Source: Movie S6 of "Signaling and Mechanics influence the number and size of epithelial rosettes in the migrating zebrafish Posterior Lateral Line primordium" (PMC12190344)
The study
The primordium is a group of about 140 cells that migrates under the skin toward the tail, guided by the chemokine Cxcl12a (Sdf1a). Within it, cells constrict apically and form epithelial rosettes (protoneuromasts), later deposited as neuromasts. The authors disturb migration and follow the rosettes by live imaging and computer models.

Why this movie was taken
To film a live embryo injected with 2 ng sdf1a morpholino, a partial knockdown. Top: membranes (probably cldnb:lyn-EGFP), intensity-coloured, warm = bright; apical constrictions are judged in this channel. Middle: nuclei (probably cxcr4b:H2A-mCherry), grey. Bottom: merge, membranes green, nuclei magenta. Spinning-disk confocal, 40x. The printed clock runs 00:00 to 10:45 (presumably h:min), about 3 min per frame by frame count, although the methods say 5 min. Scale bar 50 µm. The stage was shifted by hand and images stitched, so black areas are unimaged.

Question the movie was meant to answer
How do primordium migration and the number, position and size of apical constrictions behave over time when sdf1a is partially knocked down?

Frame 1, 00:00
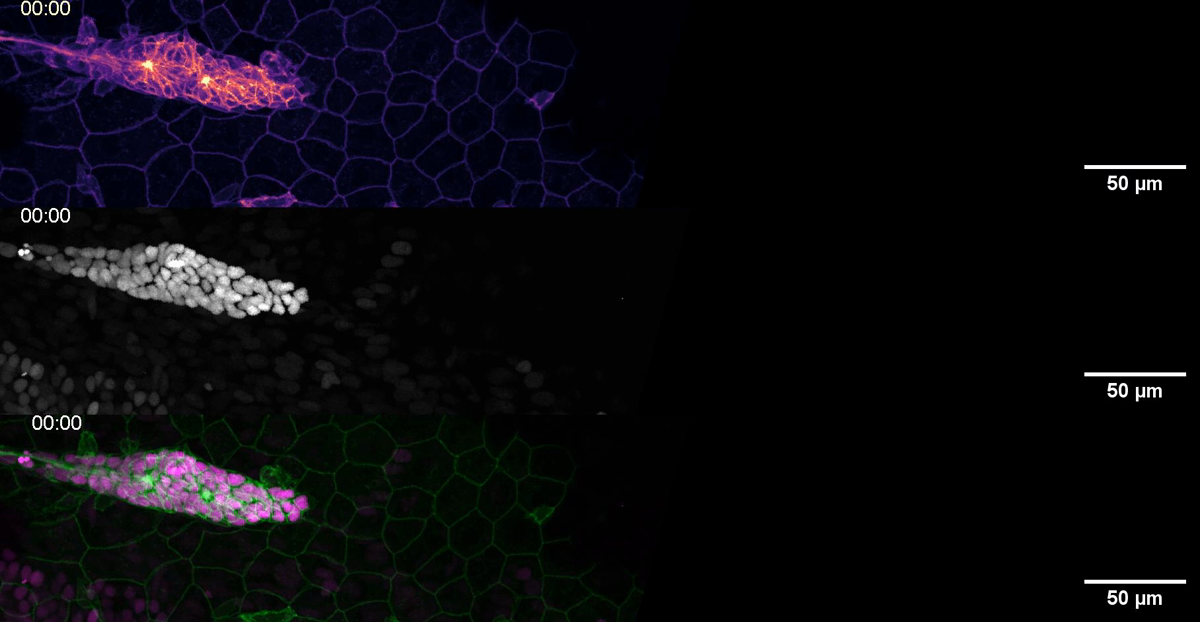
The posterior lateral line primordium is crawling, or poised to crawl, tailward beneath the skin as one cohesive epithelial group. Normally its cells read Cxcl12a along their path: leading cells use Cxcr4b to move up the signal, while trailing cells express Cxcr7b (Ackr3b), which removes the ligand and so helps the group make its own gradient. Wnt activity at the front sustains Fgf signalling behind it, and Fgf drives cells to constrict apically, through actomyosin, into rosettes that mature toward the rear and are deposited as neuromasts. Partial sdf1a knockdown weakens the guidance cue, so the movie can test whether rosettes still form, stay apart and keep their size when migration falters.

At this moment the primordium is compact and already patterned. Two intense membrane foci, about 30 µm apart, mark apical constrictions in its middle and trailing parts, while the leading cells, packed with nuclei, show no comparable focus. One very bright, condensed nucleus near the rear focus is probably a dividing cell. The rear tapers into a thin strand, probably trailing or interneuromast cells stretched along the route already taken. The large polygonal cells around it are overlying skin. A single frame cannot show whether migration is impaired.

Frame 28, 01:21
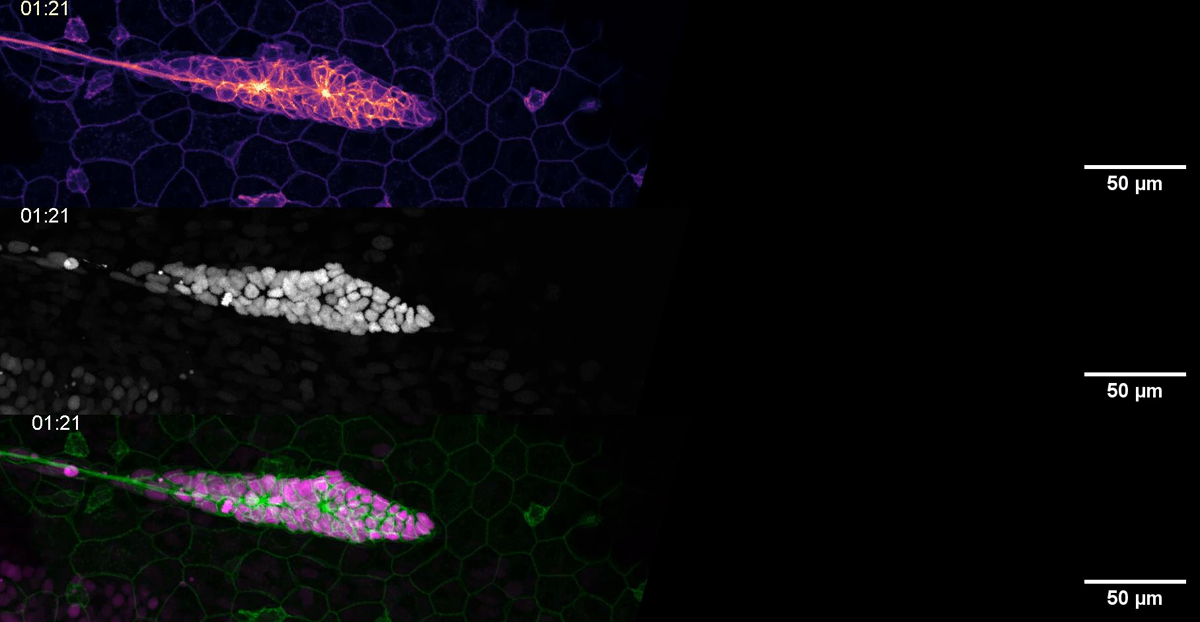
The primordium is crawling tailward, so the partial knockdown has not stopped collective migration here. Its leading tip advances about 65 µm past nearly stationary skin cells, at ~48 µm/h, probably because enough Cxcl12a remains to guide the leaders. That is close to the reported normal speed of ~0.8 µm/min [PMC7688310] and to the control-morpholino embryo over the same clock interval (~42 µm/h), so no slowing shows yet.

Both apical foci travel about 60 µm and stay about 30 µm apart, so the rosettes are carried with the tissue. The rear focus stays strong throughout. The front one dims at times in the first hour but is never lost, then sharpens into a strong constriction with membranes converging on it. A cell just ahead of it aligns its chromosomes and separates them by 00:27; its rounding may have briefly loosened the rosette, though a change in focal depth could also dim an apex.

The bright nucleus beside the rear focus splits into two sets by 00:09, so that cell was dividing. Another cell behind the rear rosette condenses its chromosomes from about 01:09 and holds a plate inside a rounded membrane outline at 01:21. Trailing cells spread into a longer strand, but no rosette has been deposited.

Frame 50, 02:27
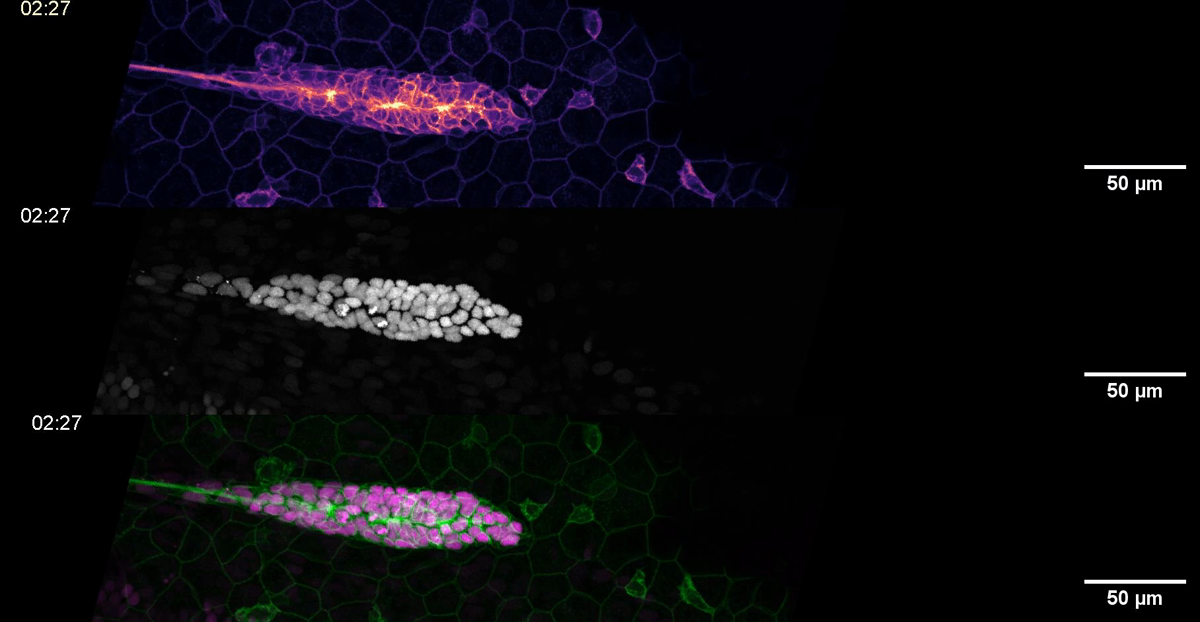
The primordium is adding a third apical constriction near its front while still migrating under the partial knockdown. From about 01:50 membranes ahead of the two older rosettes gather along the midline into a small focus, which is distinct by about 02:10 and bright by 02:27, about 23 µm ahead of the middle one. Nuclei there part into two rows, as expected if apices meet centrally. Fgf signalling from the leading domain probably recruits these cells, so here rosette formation appears to continue despite reduced Cxcl12a.

The tip gains about 45 µm (~42 µm/h), while both older foci advance about 38 µm and keep their ~32 µm spacing. The front is therefore lengthening, making room for the new rosette. Nothing has been deposited.

Behind the rear rosette, the cell that held a chromosome plate separates it into two bars by 01:24–01:27, so it completes chromosome separation. Beside the middle focus, another cell aligns its chromosomes at 02:15, and two separated sets lie there by 02:27. The middle focus is now streak-like, perhaps from that division or the neighbouring constriction.

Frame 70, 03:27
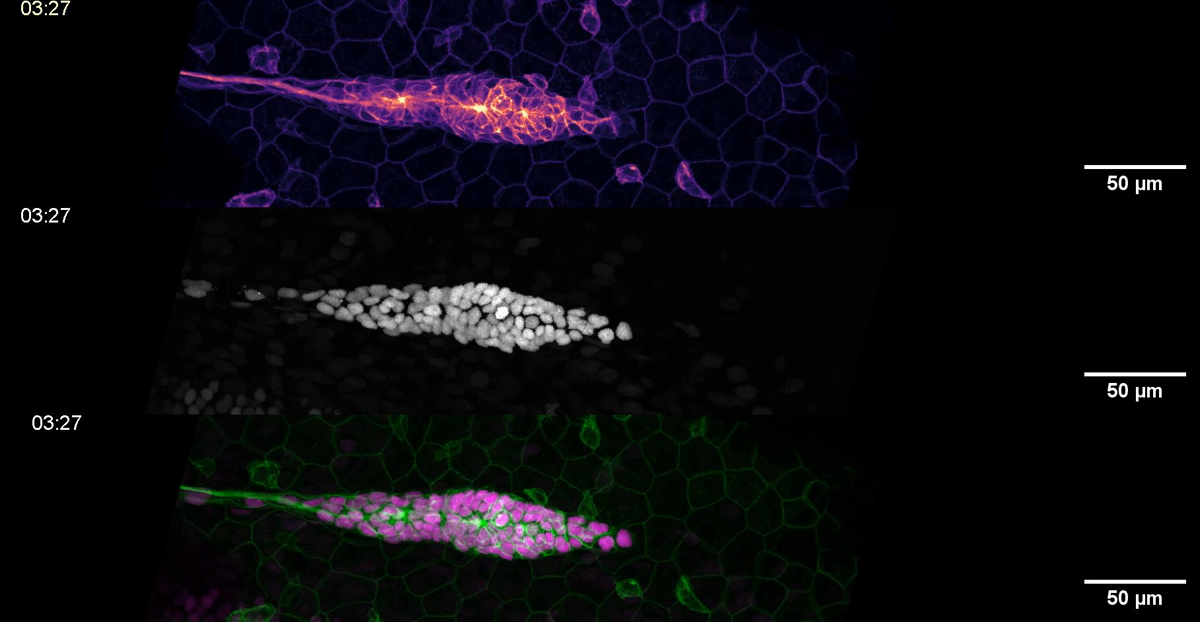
The primordium keeps crawling tailward under the partial knockdown and is now stretching along its path. Its tip gains roughly 55 µm relative to the skin, a little faster in the second half-hour, while the middle focus moves about 42 µm and the rear about 36 µm. Their spacing therefore widens from ~32 to nearly 40 µm. The rear rosette is beginning to lag, possibly a prelude to deposition, but it is still attached to the group. Leading cells thin into a tapered file, perhaps because they are outpacing the bulkier cells behind.

The third constriction is retained. It grows diffuse around 02:50–03:05, then regains a small distinct focus by about 03:15, still ~22 µm ahead of the strong middle focus and advancing with it. A cell next to it condenses its chromosomes from about 02:33 and separates them by 02:51, so mitotic rounding probably loosened this young apex briefly; a shift in focal depth could also have dimmed it.

Several cells divide beside the rear focus, which persists. By about 03:15 a cell next to the middle focus has entered mitosis, and at 03:27 its membrane is rounded around condensed chromosomes.

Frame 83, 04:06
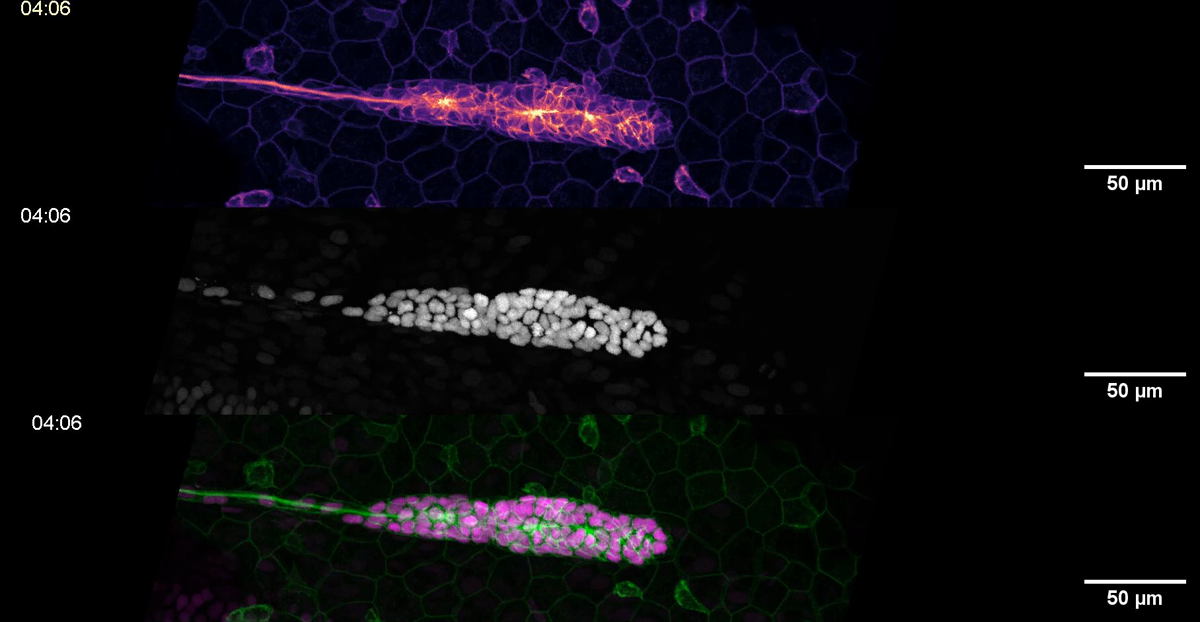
The primordium has consolidated its third apical constriction, now a compact bright focus with converging membranes about 26 µm ahead of the middle rosette. It is already a clear small focus early in the interval and sharpens further toward the end. Partial Cxcl12a loss therefore has not prevented this front rosette from forming here.

The tip slows, gaining only about 18 µm while the middle focus moves about 29 µm and the front focus slightly more. Cells behind catch up, turning the thin leading file into a broad, blunt front. A leader enters mitosis by 03:33 and has separated its chromosomes by 03:48; such divisions may briefly weaken forward pull, but weaker guidance could also slow the tip.

The rear rosette moves about 22 µm, widening its gap from the middle one to ~45 µm. A notch now separates their nuclei, which could be an early step toward deposition, while trailing cells string out singly behind. The mitotic cell beside the middle focus divides by 03:33, and that rosette persists.

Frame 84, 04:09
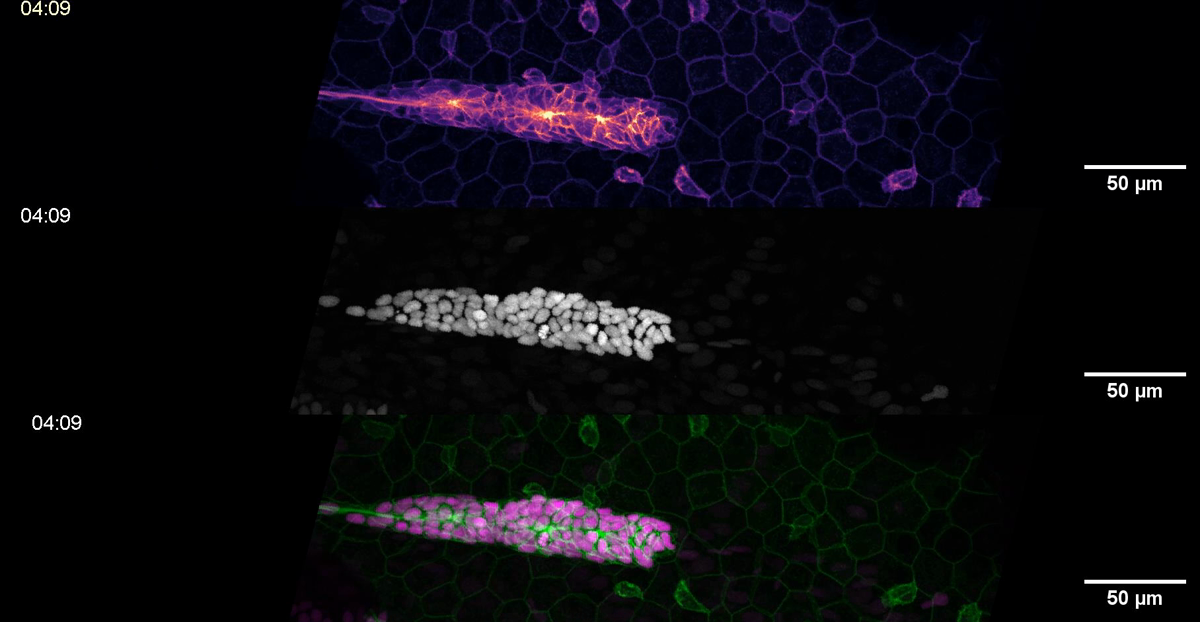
The primordium keeps crawling tailward in this short step, and its three apical constrictions are all retained. Relative to the skin, the middle and front foci advance about 5–6 µm, about 26 µm apart, and the tip about 4 µm. That is a lot for 3 minutes, so the stage shift here may have added time the clock does not count; I would not read it as a speed-up.

The trailing end moves in a graded way. The rear rosette advances roughly 4–5 µm and the cells at its back edge about 3 µm, while the nearest single nuclei in the strand move 1 µm or less. The strand cells have essentially settled on the skin, probably as future interneuromast cells, and the tissue stretches between them and the still-moving rosette. That rosette therefore remains undeposited, although its gap to the middle one, now ~47 µm, has if anything grown slightly. The strand's more distant cells have only left the imaged field.

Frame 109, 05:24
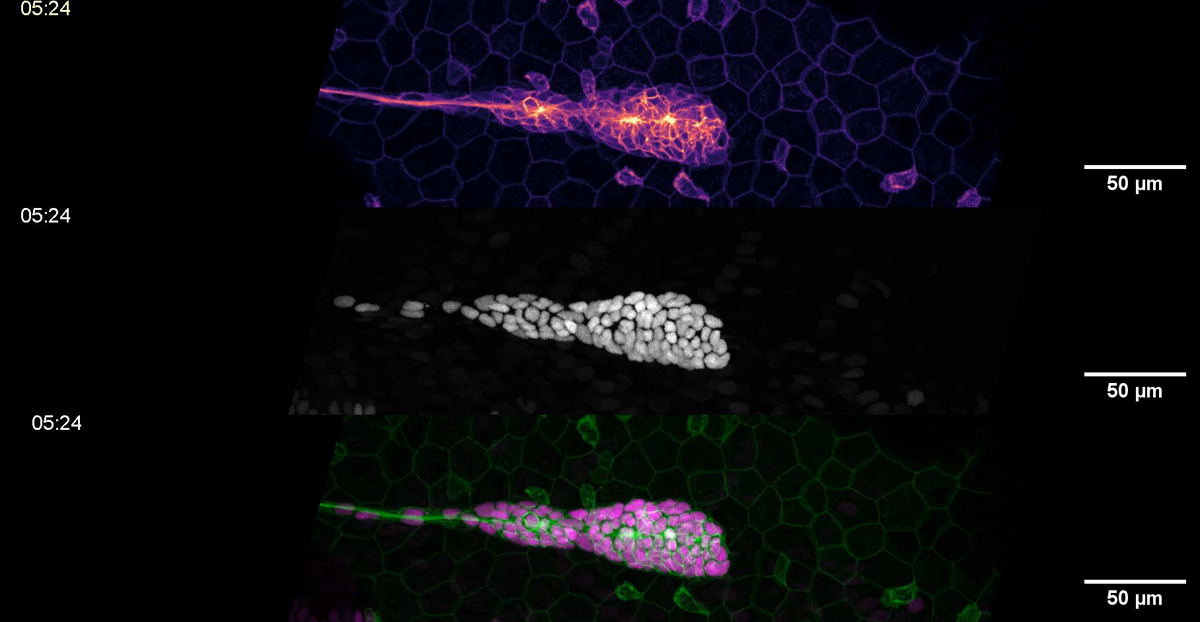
The primordium is piling up behind a slowed front. Its tip gains only about 27 µm in 75 minutes (~22 µm/h), while the front, middle and rear rosettes advance roughly 34, 43 and 43 µm. The compact group therefore shortens and its front widens into a blunt club, probably because leading cells meet a weaker or patchier Cxcl12a cue while followers keep crawling. An obstacle, or leaders turning out of their path, could do the same.

The middle and front constrictions are squeezed from ~26 to ~18 µm apart but remain distinct, so crowding has not fused them so far. The rear rosette keeps its ~45 µm gap to the middle one, so it is still being carried forward rather than deposited, though the waist ahead of it narrows. Behind it, more cells peel into the single-file strand.

A cell beside the middle focus is in mitosis: its condensed chromosomes form a short bar by 04:12–04:15, then a compact ring, as a plate seen end-on would look, and are no longer distinct by about 04:30. The daughters are not resolved, perhaps because it divides along the depth of the tissue. The middle rosette persists.

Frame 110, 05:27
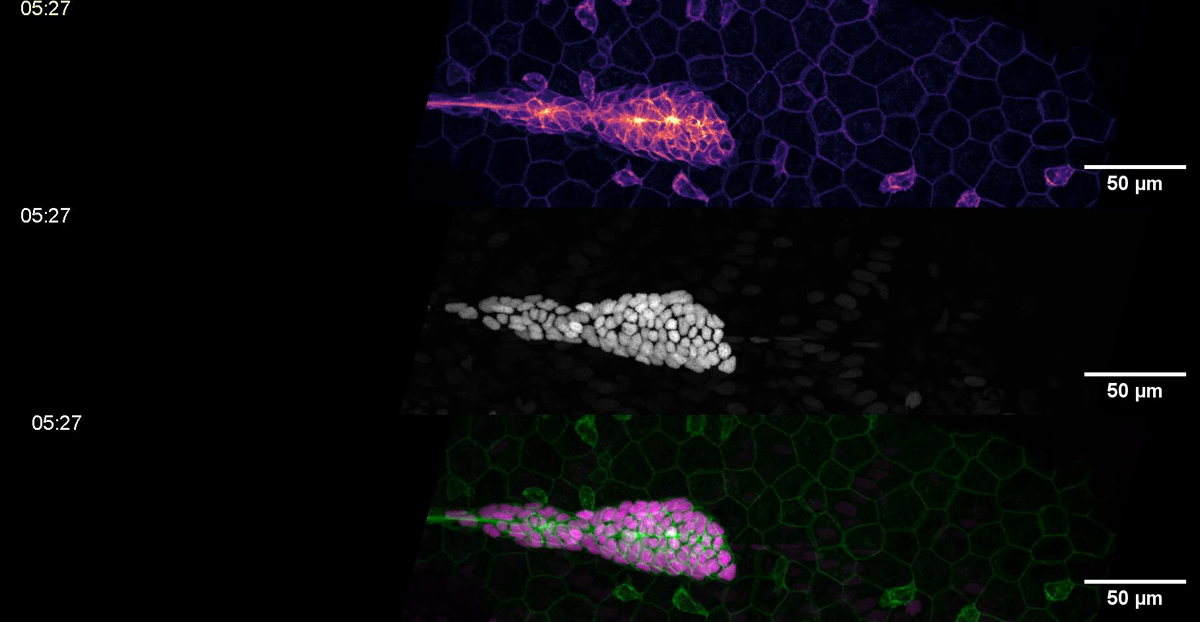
The primordium is still carrying all three rosettes tailward as one connected tissue. Relative to the skin, its tip gains about 4 µm and the rear and middle apical constrictions about 3–4 µm, so the ~45 µm gap between them holds. The front focus moves slightly less, leaving it ~17 µm from the middle one, still distinct. Such travel in 3 minutes would far exceed the recent ~20 µm/h, so the stage shift probably again hides extra time.

Beside the rear constriction, one cell was probably in mitosis. A large round nucleus inside a rounded membrane outline gives way to narrow, parallel nuclear bars, as expected if its chromosomes have separated. Completing that within 3 minutes would be quick, which also suggests uncounted time. The rear focus persists, looking somewhat smaller, so this division has not dismantled the rosette.

Leaders on the lower side edge slightly ahead, making the blunt front asymmetric; one step cannot show whether they have found better guidance.

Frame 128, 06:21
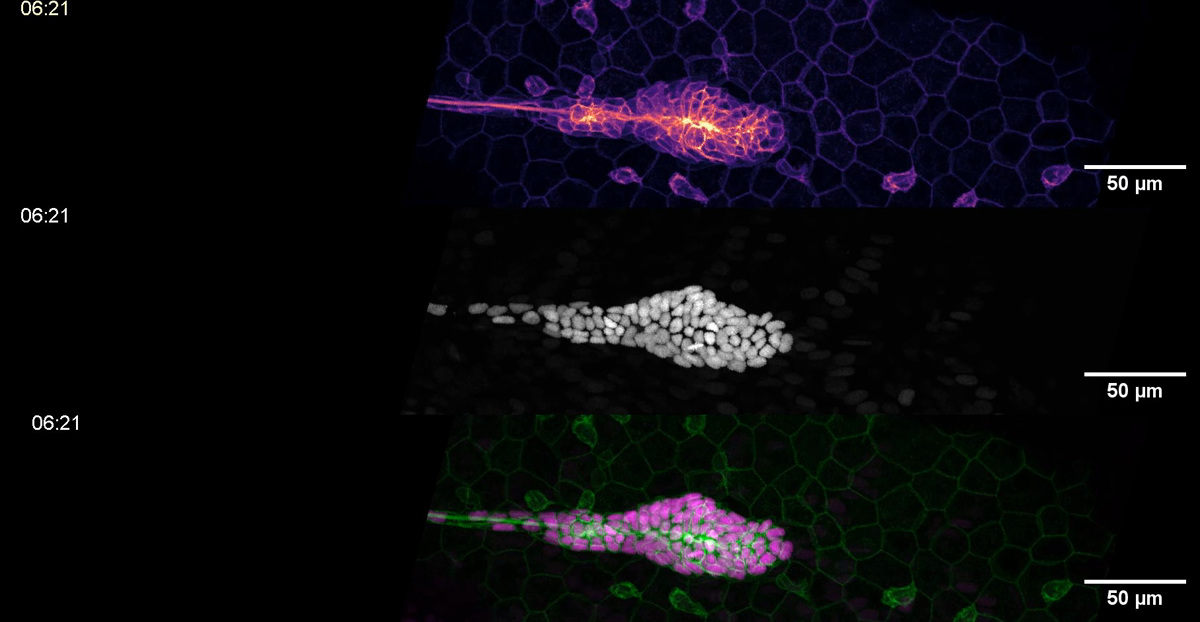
The primordium has regained a forward point: leading cells on its lower side pull out as a lobe, then bend back toward the midline, while the upper shoulder lags. This supports the idea that some leaders had found better guidance, though traction or obstacles could differ too. The tip gains about 28 µm (~30 µm/h), faster than in the earlier pile-up.

A leader aligns its chromosomes at 05:36 and separates them by 05:45. The tip almost pauses then, but moves on as the daughters stay at the front.

The middle constriction gains on the front one, and by 06:21 their foci lie roughly 10 µm apart within one elongated bright apical patch. Crowding may be pushing the two rosettes toward merging, but fusion is not established. A cell beside them now carries a bar-like chromosome plate, which could also distort local apices.

The rear rosette advances about 22 µm and sharpens, still attached, as its rearmost cells sort into the single-file strand.

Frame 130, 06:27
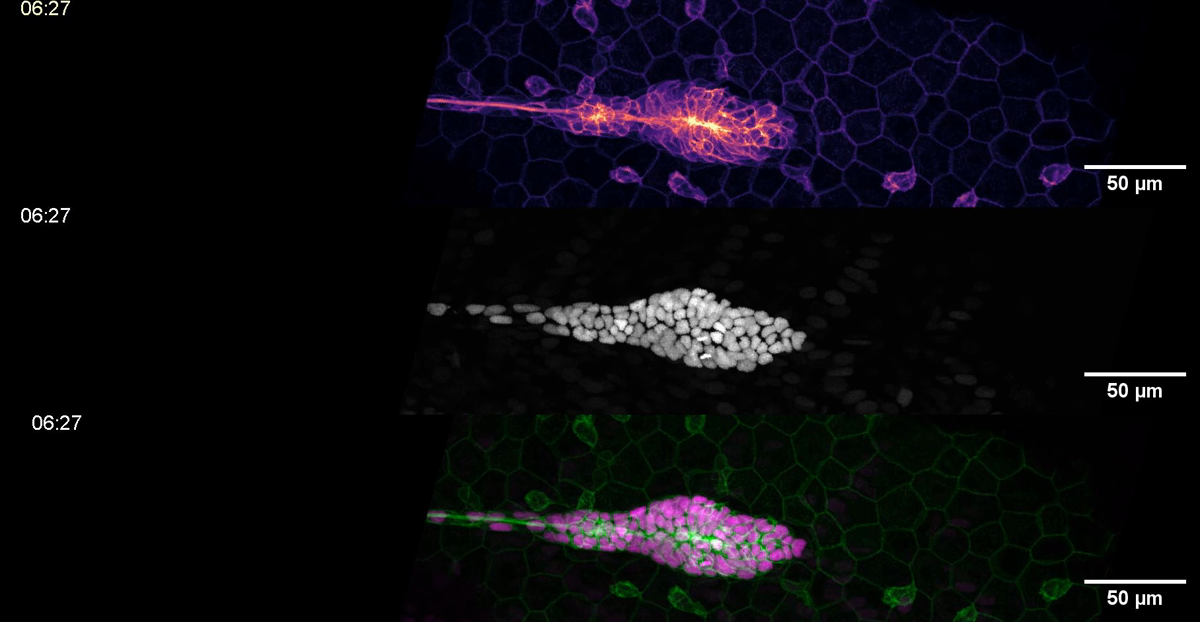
A cell beside the crowded middle and front rosettes completes chromosome separation. Its bar-like metaphase plate, lying roughly along the migration axis, has split into two parallel sets by 06:24, inside a rounded membrane outline. The sets lie about 9 µm apart by 06:27, so they are being pulled across the tissue, which would place the daughters side by side and add width rather than length. The apical signal next to them persists as one elongated bright streak with two peaks about 11 µm apart. This division has not dismantled the constriction, but whether the two rosettes are fusing remains open.

The primordium keeps crawling: its tip gains about 6–7 µm in two steps and sharpens, while the rear rosette advances about 4 µm, in line with its recent pace, still attached, and the strand cells stay put. The leaders are briefly pulling ahead of the rosettes; six minutes is too short to call a lasting speed-up.

